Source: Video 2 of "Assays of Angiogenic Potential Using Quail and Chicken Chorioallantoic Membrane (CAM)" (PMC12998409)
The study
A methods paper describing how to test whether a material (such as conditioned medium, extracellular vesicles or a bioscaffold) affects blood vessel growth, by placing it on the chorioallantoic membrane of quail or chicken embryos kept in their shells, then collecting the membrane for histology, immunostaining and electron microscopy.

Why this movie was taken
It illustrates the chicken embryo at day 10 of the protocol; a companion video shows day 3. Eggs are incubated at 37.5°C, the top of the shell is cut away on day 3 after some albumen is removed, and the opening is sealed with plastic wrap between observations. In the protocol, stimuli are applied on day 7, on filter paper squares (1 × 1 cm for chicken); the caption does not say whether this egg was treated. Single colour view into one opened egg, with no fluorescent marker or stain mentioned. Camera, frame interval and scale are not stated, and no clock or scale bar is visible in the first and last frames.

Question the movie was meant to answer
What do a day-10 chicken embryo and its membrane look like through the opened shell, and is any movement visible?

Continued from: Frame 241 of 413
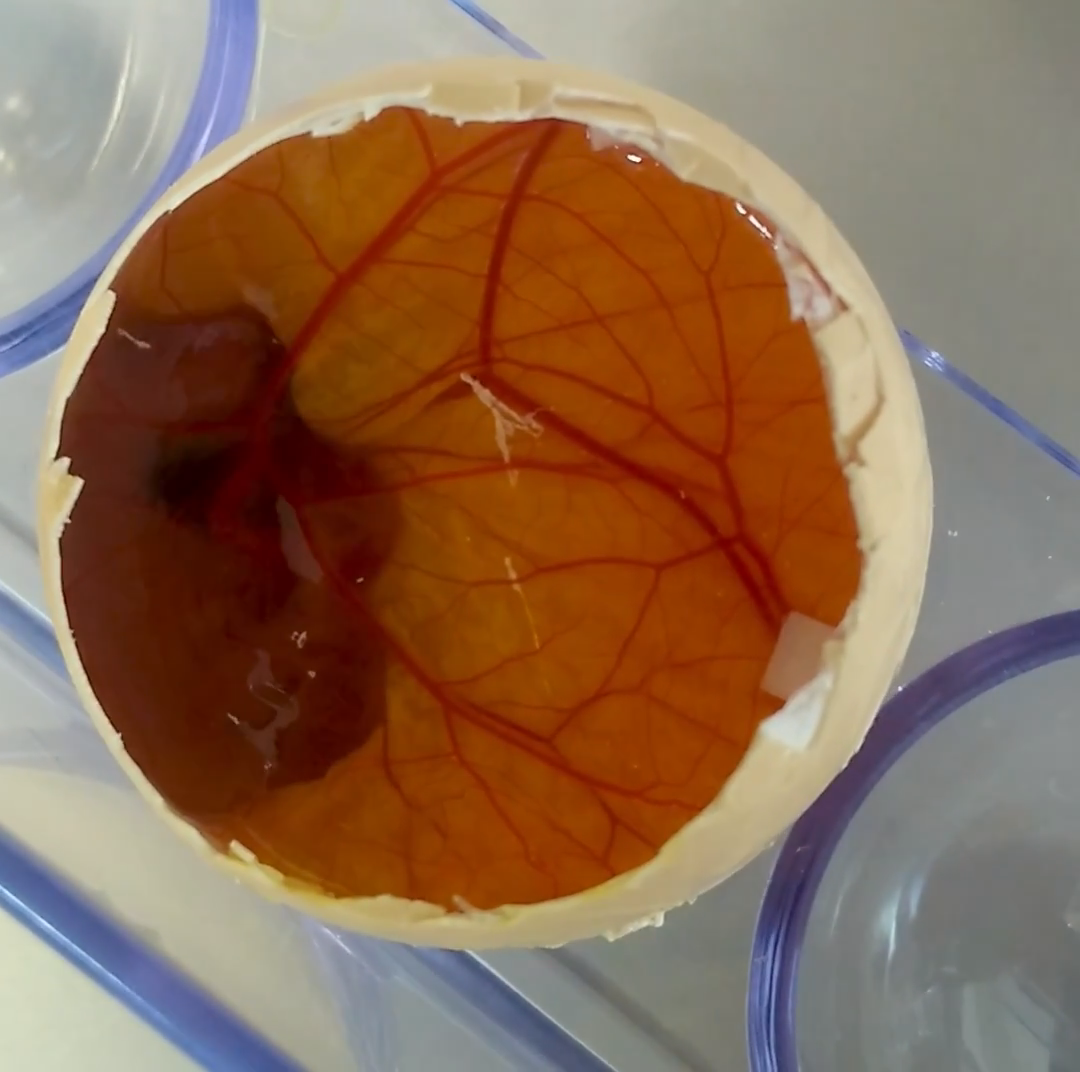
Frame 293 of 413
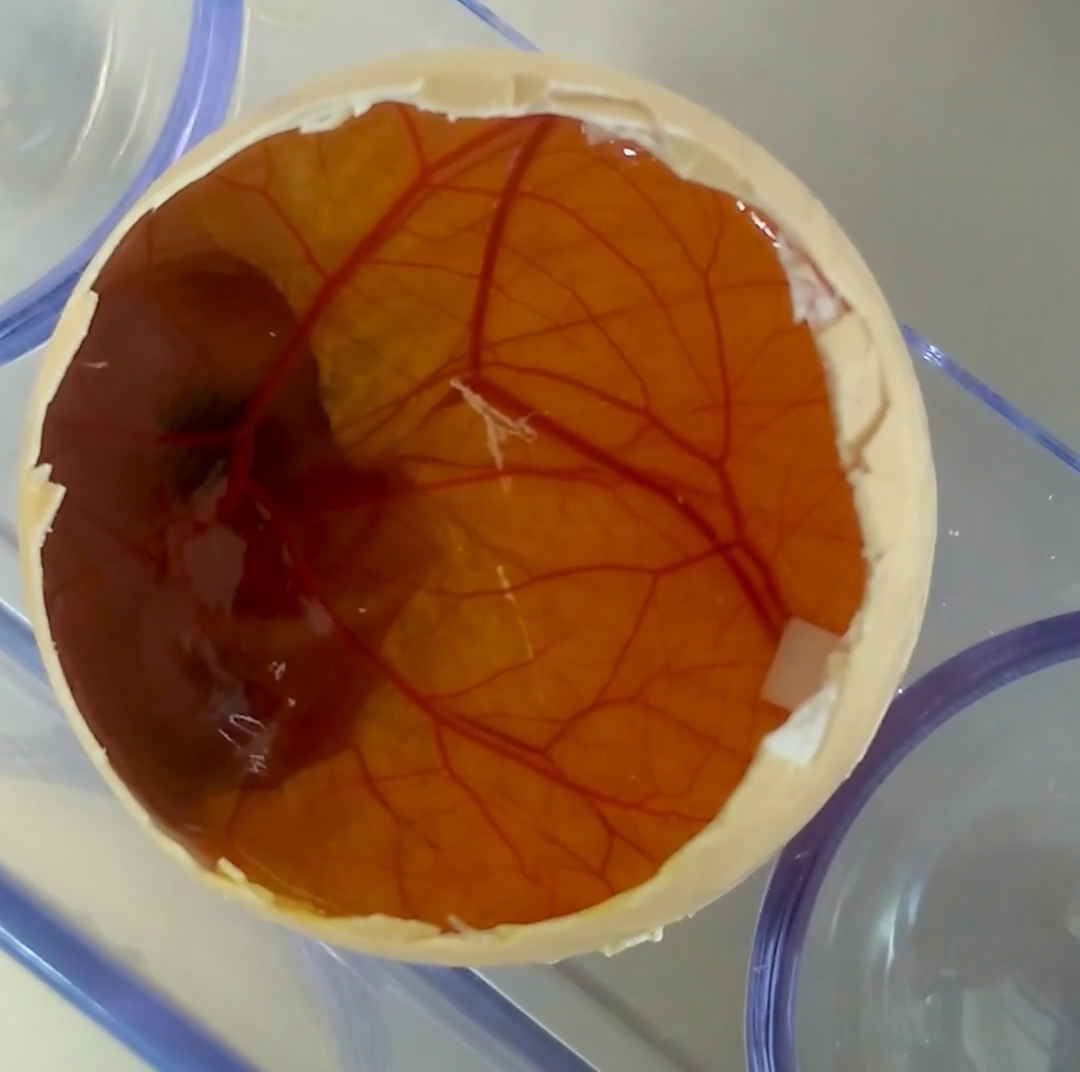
The embryo kicks a limb and then makes a broad outward movement. Between about frames 246 and 249 a straight, pale band snaps into view at the trunk edge and then changes orientation. It is probably a leg, and it appears much faster than the body's slow swings, while the head lobe edge barely moves. An amniotic squeeze should move the body as a whole, so this quick local motion points to the embryo's own limb muscles.

The head lobe then pushes progressively farther along the shell, the middle of the trunk bulges outward, and the far end draws in. Head and trunk now move out together, which suggests rolling or turning as well as bending. The outline comes close to that of the opening frames, when both were also out, though the presumed eye sits nearer the trunk. What drives this slow roll is still open.

The deep red area spreads beyond the visible vessels, so converging vessels alone no longer explain it; blood-rich tissue beneath has probably rotated into view. The CAM follows the body locally: the vessel convergence shifts away from the head, and new glints show the surface tilting. Farther out, the branches keep their layout, consistent with a flexible membrane accommodating movement.

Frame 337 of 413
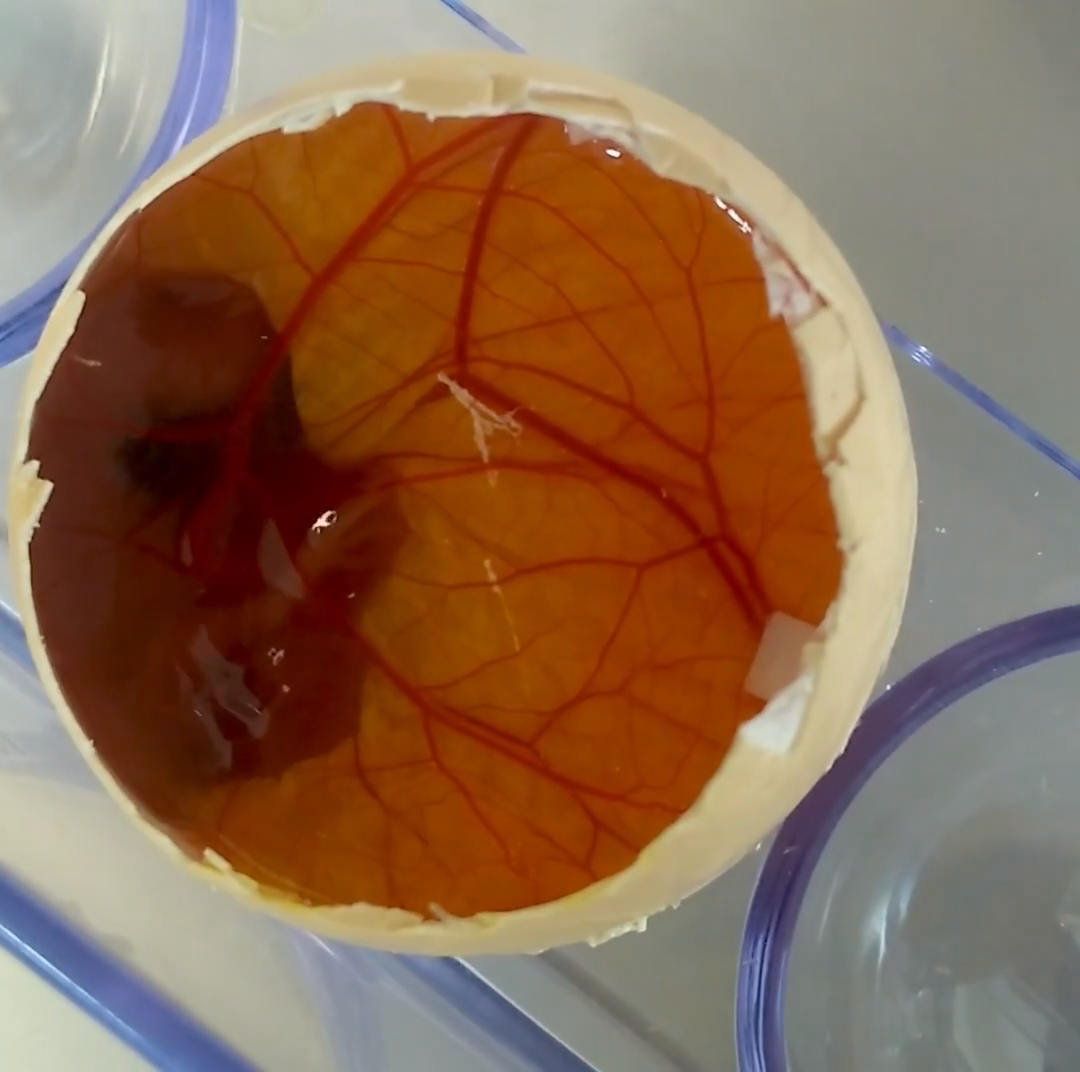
The embryo reaches its farthest outward posture and then starts to reverse it. The head lobe is pushed farthest along the shell at about frame 311 and the trunk bulges most at about 308; both then draw back, with the presumed eye shifting toward the trunk.

A leg unfolds meanwhile. A pale band stretches across the trunk to its edge by about frame 312, and from about 326 its end splits into narrow, diverging rays. These are best read as toes, seen through the membrane as the foot turns and spreads. Free toes are expected at this stage, because the tissue between chicken digits dies back earlier (PMC7229147). The spreading foot supports limb-muscle activity on top of the slower body swing, whose driver remains unresolved.

The deep red area first expands over the trunk between head lobe and leg, then clears from the outer bulge where the foot lies. This change without fresh branching supports movable blood-rich tissue beneath the CAM; altered filling remains possible.

The CAM's vessel convergence stays displaced away from the head and edges slightly outward, while glints shift and a bright new one opens over the toes. Farther out, the branches keep their layout, so the membrane absorbs the strain near the embryo without visible vessel rupture.

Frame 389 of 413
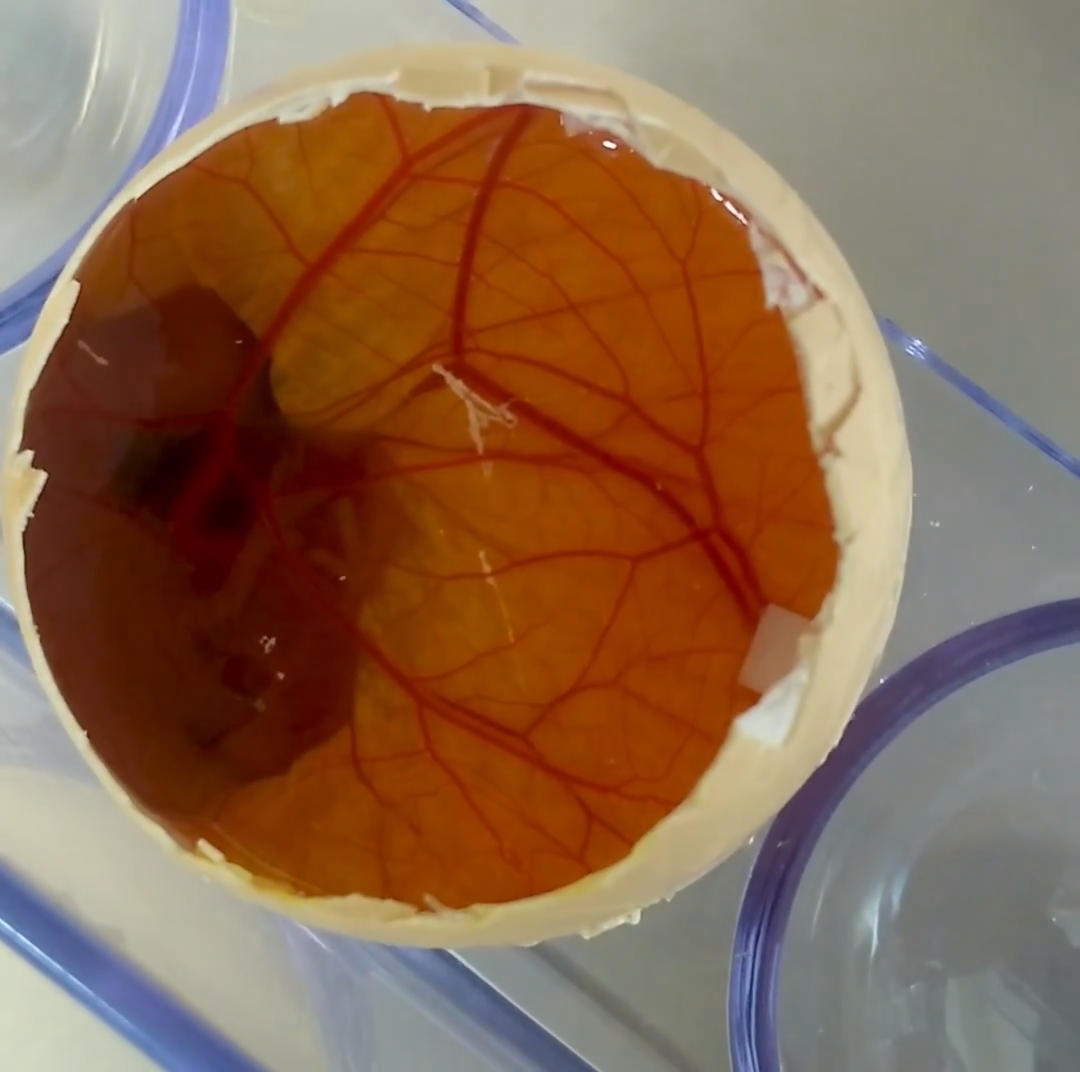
The embryo completes its withdrawal and moves its limbs on their own. The head lobe draws in toward the shell and trunk, mostly in the first half of the interval, and then eases slightly back out. The trunk's middle also withdraws at first but swells outward again later, so head and trunk are no longer in step. The presumed eye stays on the trunk side of the crossing vessel.

The foot with spread toes sweeps toward the head. Then, between about frames 381 and 387, a second set of splayed digits swings in at the outer trunk edge, probably the other foot, although a wing is possible. The head lobe and trunk outline hardly change meanwhile, so limb muscles are probably acting; rocking of the whole body would not easily move one limb against the trunk.

As the body withdraws, the vessel convergence moves back toward the head, and the large glints beside it shrink and vanish, suggesting that the tilted or wrinkled surface has flattened. This reversal indicates elastic stretching rather than lasting vessel rearrangement. Deep red tissue persists and spreads behind the toes to the outer bulge, so the vessel crossing the lower trunk loses contrast; altered filling remains possible. Over the yolk, the vessels keep their layout.

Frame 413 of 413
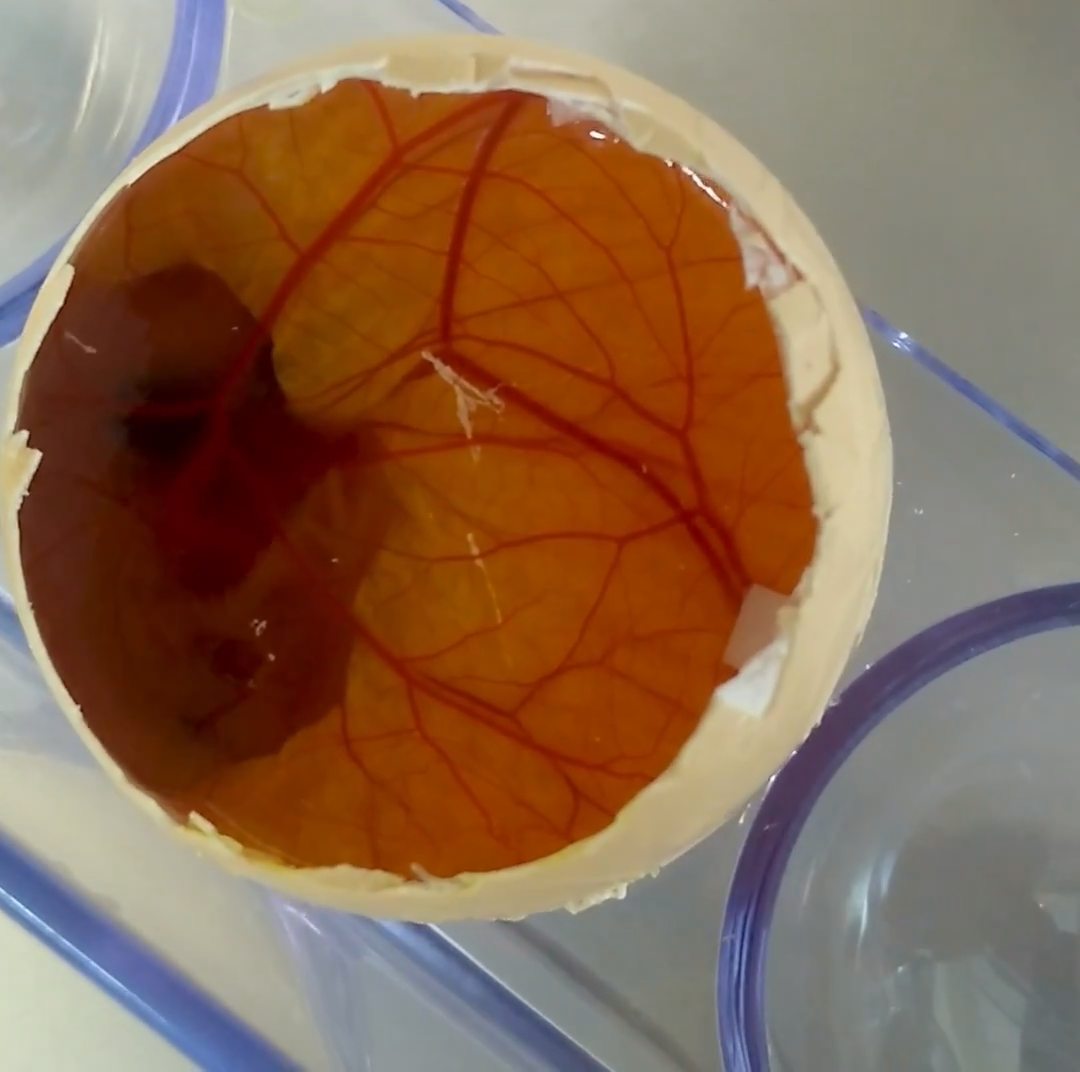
The embryo moves again beneath the CAM, limbs first and then the head. Within about the first ten frames the two sets of digits close together into one fan of about three spread toes, which lies at the end of a pale shank crossing beneath a CAM vessel. This is the clearest view of a foot, so the narrow pale bands are very probably limbs. The presumed eye then moves steadily toward the head end and comes to lie across the side vessel it had mostly sat beside. The head lobe pushes slightly outward, and the movement is still under way when the movie stops.

The deep red area fills in as one broad patch between head lobe and leg, while clearing from the outer trunk edge behind the toes. The vessel crossing the trunk fades over it, while its branches over the yolk stay distinct. Blood-rich tissue has probably rotated into view, though altered filling cannot be excluded.

This time the vessel convergence shifts only slightly and no large glints open, so the body turns with little pull on the CAM. The movie thus ends with a living embryo moving body and limbs under a vascular pattern that stays intact; limb muscles probably act, the driver of the slower swings stays open, and neither blood flow nor vessel growth is resolved.

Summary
At day 10, the chick embryo lives beneath the chorioallantoic membrane (CAM), whose vessels normally carry blood from the embryo to surface capillaries for gas exchange. The frame interval is unknown, so times are frame numbers. The body swings slowly to and fro throughout. The head lobe is farthest out at about 35, 194 and 311 and farthest in at about 88, 231 and 369, so withdrawals come about 140 frames apart. Between about 53 and 157 the trunk moves opposite to the head; from 241 to 337 both go out and start back together, probably with rolling. A quieter spell falls around 157–176. On top of these swings, limbs move much faster: a leg-like band snaps into view at about 246–249, toes spread at 326–337, and a second set of digits swings in at about 381–387. The CAM over the body is carried with it in every swing, while branches over the yolk keep their layout, so the membrane tolerates this motion without visible rupture. Limb muscles probably act; the slow swings could come from spinal motor activity, amniotic contraction, or both.

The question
The movie answers clearly that movement is visible, and partly what the embryo and CAM look like. Measured against the CAM branches over the yolk, head and trunk change position repeatedly, which camera drift cannot explain. Frame 1 shows a dark embryo against the shell under a well-branched CAM. The presumed eye, in a head lobe, is probable because it travels with that lobe beneath the vessels; a foot with spread toes is very probable in frames 337–413. Capillaries, blood flow and heartbeat are not resolved. Vessel growth is not seen, and treatment and any effect on angiogenesis cannot be judged.

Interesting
1. The embryo shows two kinds of movement: slow, recurring body swings and quick limb movements that occur while the body outline hardly changes. The quick ones fit the spontaneous motor activity of the spinal cord at this age, which comes in episodes (PMC1855078). The slow ones could instead be rocking by the amnion, which in birds contracts by itself at about 25 per minute (PMC9574641). I am confident of both kinds of movement, less so of their drivers. A recording with a clock, before and after a neuromuscular blocker, would help: limb movements should stop, while amniotic smooth muscle should keep contracting.

2. The CAM over the embryo shifts and recoils with each swing from the first interval on. Flecks at the trunk edge move by about 3% of the opening's width in step with the body, while points over the yolk move by about 0.5% or less. It probably stretches elastically, so cells near the embryo may feel more strain, which could bias where angiogenesis is scored. I am confident of the displacement; the effect on growth is speculation. Comparing sprouting near and far from the embryo in untreated eggs would test it.

3. The blood-rich area shrinks to little more than half its starting extent by about 170, grows again by 224 and 271, and by 413 forms one broad patch between head and leg. Blood-rich tissue probably rotates in and out of view, perhaps heart or liver, but altered filling is possible. I am moderately confident. Ultrasound or optical coherence tomography with Doppler could separate rotation from filling.

